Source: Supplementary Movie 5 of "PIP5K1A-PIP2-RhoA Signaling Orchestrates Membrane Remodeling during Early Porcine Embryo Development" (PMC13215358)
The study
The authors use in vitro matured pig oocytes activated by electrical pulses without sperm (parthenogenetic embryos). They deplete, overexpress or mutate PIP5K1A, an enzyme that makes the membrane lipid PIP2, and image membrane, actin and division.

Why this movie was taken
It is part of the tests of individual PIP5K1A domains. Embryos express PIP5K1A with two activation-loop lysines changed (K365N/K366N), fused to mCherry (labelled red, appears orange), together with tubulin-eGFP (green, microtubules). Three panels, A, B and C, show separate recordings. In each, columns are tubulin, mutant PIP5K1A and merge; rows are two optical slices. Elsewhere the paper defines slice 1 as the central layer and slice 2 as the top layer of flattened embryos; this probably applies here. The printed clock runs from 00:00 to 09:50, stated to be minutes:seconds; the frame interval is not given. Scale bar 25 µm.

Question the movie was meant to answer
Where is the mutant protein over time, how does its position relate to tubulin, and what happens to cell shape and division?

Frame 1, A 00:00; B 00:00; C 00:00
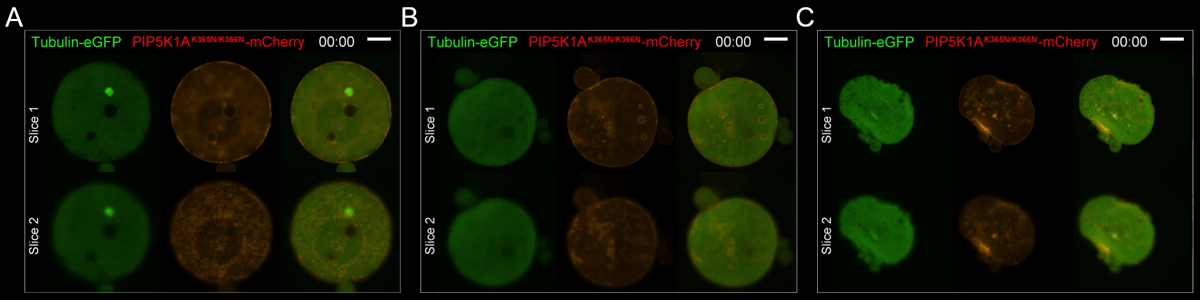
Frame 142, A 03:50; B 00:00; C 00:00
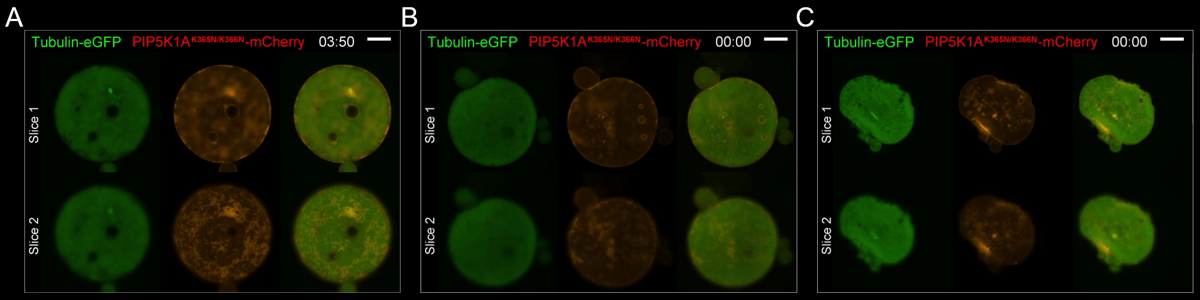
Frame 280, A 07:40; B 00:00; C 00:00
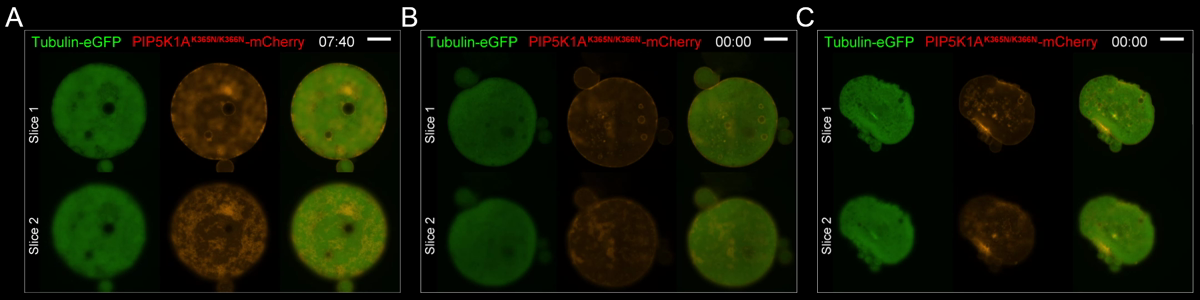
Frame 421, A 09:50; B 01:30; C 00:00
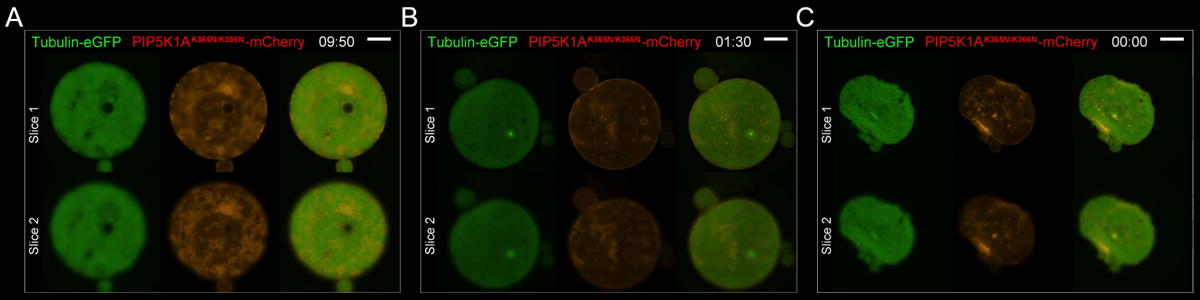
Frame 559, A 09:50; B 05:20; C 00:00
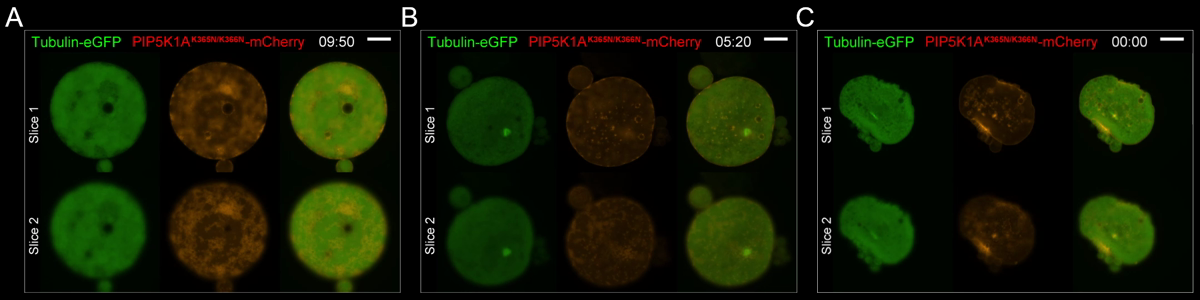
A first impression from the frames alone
Mutant PIP5K1A gathers at the microtubule focus only as the focus declines, in two separate embryos. Frames: A and B both start with a focus that the mutant does not clearly share. The mutant then builds up there as tubulin falls, in A from the first steps and clear by about 01:00, in B from about 04:40 after the focus peaked near 03:40. The cluster outlasts most or all of the tubulin. Established: PIP5K makes PIP2 at membranes, and late mitosis reorganises endosomes, ER and cortical membrane. Inference: the shared order suggests a cell-cycle-timed event such as mitotic-exit vesicle delivery, cortical clustering above the spindle, or membrane wrapping chromatin, rather than binding to microtubules. B's earlier interphase nucleus shows no obvious mutant enrichment, which argues weakly against simple nuclear import as the source.

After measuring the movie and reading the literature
Enzyme patch gathers at the fading spindle site
In two of three filmed pig embryos, a mutant lipid-making enzyme builds up at the site of the small cell-division spindle while the spindle fades, and in the one embryo where the start was filmed the build-up began when the spindle signal peaked; a PIP2 marker gathers in a similar way elsewhere in the paper, so this need not be special to the enzyme.

Limits first. The movie has no chromosome, actin or neutral membrane marker and no mCherry-only control, so anaphase, contraction and enzyme-specific enrichment are not tested. Only three embryos are shown.

What is seen. In two of three embryos, mutant PIP5K1A builds up at a compact tubulin focus, read here as a small spindle, while that focus fades. In B, the only embryo with a filmed onset, the mutant stays at or just below cell average for over two minutes while the focus grows. It turns upward as tubulin peaks near 03:40, passes the 99th percentile of same-size patches by about 05:00, and ends near three times cell median with tubulin at 1.2. In A, tubulin reaches background by about 04:30 while the mutant climbs from 1.3 to 2.5 and then fades. A is already enriched at its first frame, so the order is cleanly shown in B alone. C differs: its mutant gathers at the furrow, away from the tubulin streak.

What it probably is. Clustering in the cortex near the spindle at mitotic exit fits best, at about 70%. In early A the mutant is sharpest in the top slice and tubulin brighter in the central slice; B does not separate, and A reverses late. In B, surface puncta appear at the focus as older plaques fade. Inward motion around the focus exceeds other centres in both embryos and is absent in B before the peak. Against this, a mirror site moves inward as much or more at peak contraction, a growing blob gives some false inflow, and surroundings are not strongly depleted. Transport alone is therefore not shown, and vesicle delivery remains possible.

Specificity. In one S4B embryo the PIP2 probe rises with the mutant; in S1D, by eye, PIP2 and actin probes gather at a furrow without mutant. Membrane folding could contribute, as for PIP2 'domains' in worm zygotes. Microtubule binding and nuclear import fit poorly.

The paper. Its legend already says the mutant aggregated in the plasma membrane during anaphase (A), initiated the furrow and recruited residual spindle (B), and did not capture spindles (C). Fig 8 and Figs S2-S3 do not plot this. What is left is the timing: in B the spindle holds the site before the cluster arrives. That argues against first capture but not against later recruitment of residual spindle. Convergent cortical flow at cytokinesis is established.

Verdict: the observation is real in two embryos, largely stated by the authors, and a modest new case of a known process.

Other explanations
1. Mutant binds microtubules or spindle: under 5%. B's mutant stays at or below cell median for over 2 min beside a growing focus; Fig S2B shows wild-type PIP5K1A not enriched on the spindle.
2. Membrane topology (folds, microvilli, blebs adding membrane per pixel) rather than enzyme enrichment: about 50% as a contributor, compatible with the best explanation and not separable here. PH-PLCD1 gathers alike; in worm zygotes PIP2 'domains' are filopodia. No neutral membrane marker filmed.
3. Vesicle or ER delivery, or membrane around reforming chromatin: about 20% as main cause. For: hazy slice 1 signal, surroundings not depleted, weak slice separation in B. Against: sharp top-slice signal in early A, converging surface streaks.
4. Nuclear import: under 3%. No enrichment in B's nuclear region before breakdown (0.88).
5. Focus drift, bleaching, display scaling: under 3%. Two embryos, both slices, local ratios, opposite trends.
6. Cluster first captures the spindle (one reading of the legend for B): unlikely in B, where tubulin holds the site from about 01:00 and the mutant arrives near 03:40 (1 of 1). Later drawing-in of RESIDUAL spindle, the legend's literal wording, is not excluded.

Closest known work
Nearest: PMC13215358 (source, opened). Same embryos; reports anaphase membrane aggregation and furrow initiation. Left as new: the time courses, onset at the tubulin peak in one embryo, and spindle at the site before the cluster in that embryo.
PMC5117871 (passages opened): C. elegans zygote; cortical flow compresses actin into the furrow, measured by PIV. Same: convergent flow at division. Differs: organism, actin not PIP5K, band not spot.
PMC6679585 (passages opened): PH-PLCD1 structures in the C. elegans zygote are filopodia and reappear at the onset of cytokinesis. Differs: mainly polarity, no PIP5K.
PMC12886786 (passages opened): PIPKIgamma at the ingressed furrow and midbody in HeLa; PI(4,5)P2 accumulates early at the new furrow. Differs: isoform, stage, cell.
PMC6168559 (abstract only): Cdk1 inactivation triggers actin-driven post-anaphase spindle movement in mouse oocytes; similar timing logic, meiotic.

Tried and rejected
Bleed-through: rejected. Focus artefact: one bad image, before the event. Flow as pure intensity growth: the synthetic blob gives 0.057 and a true 0.2 px/step is recovered as 0.188, so part is real motion. Focus-specific flow: not upheld at all times, the mirror site matches or exceeds it at peak contraction. Ring depletion as proof of transport: not found. General 'mutant above, spindle below' stacking: dropped, only early A supports it. General 'inflow ends when tubulin is gone': dropped, A only. Panel C tracking: the tracker jumped, used by eye only. Printed clock: nuclear loss to furrow within 10 min is unusually fast for a mammalian zygote, so units may be mislabelled (inference); order is unaffected. Scale bar detection failed, so flow stays in pixels.

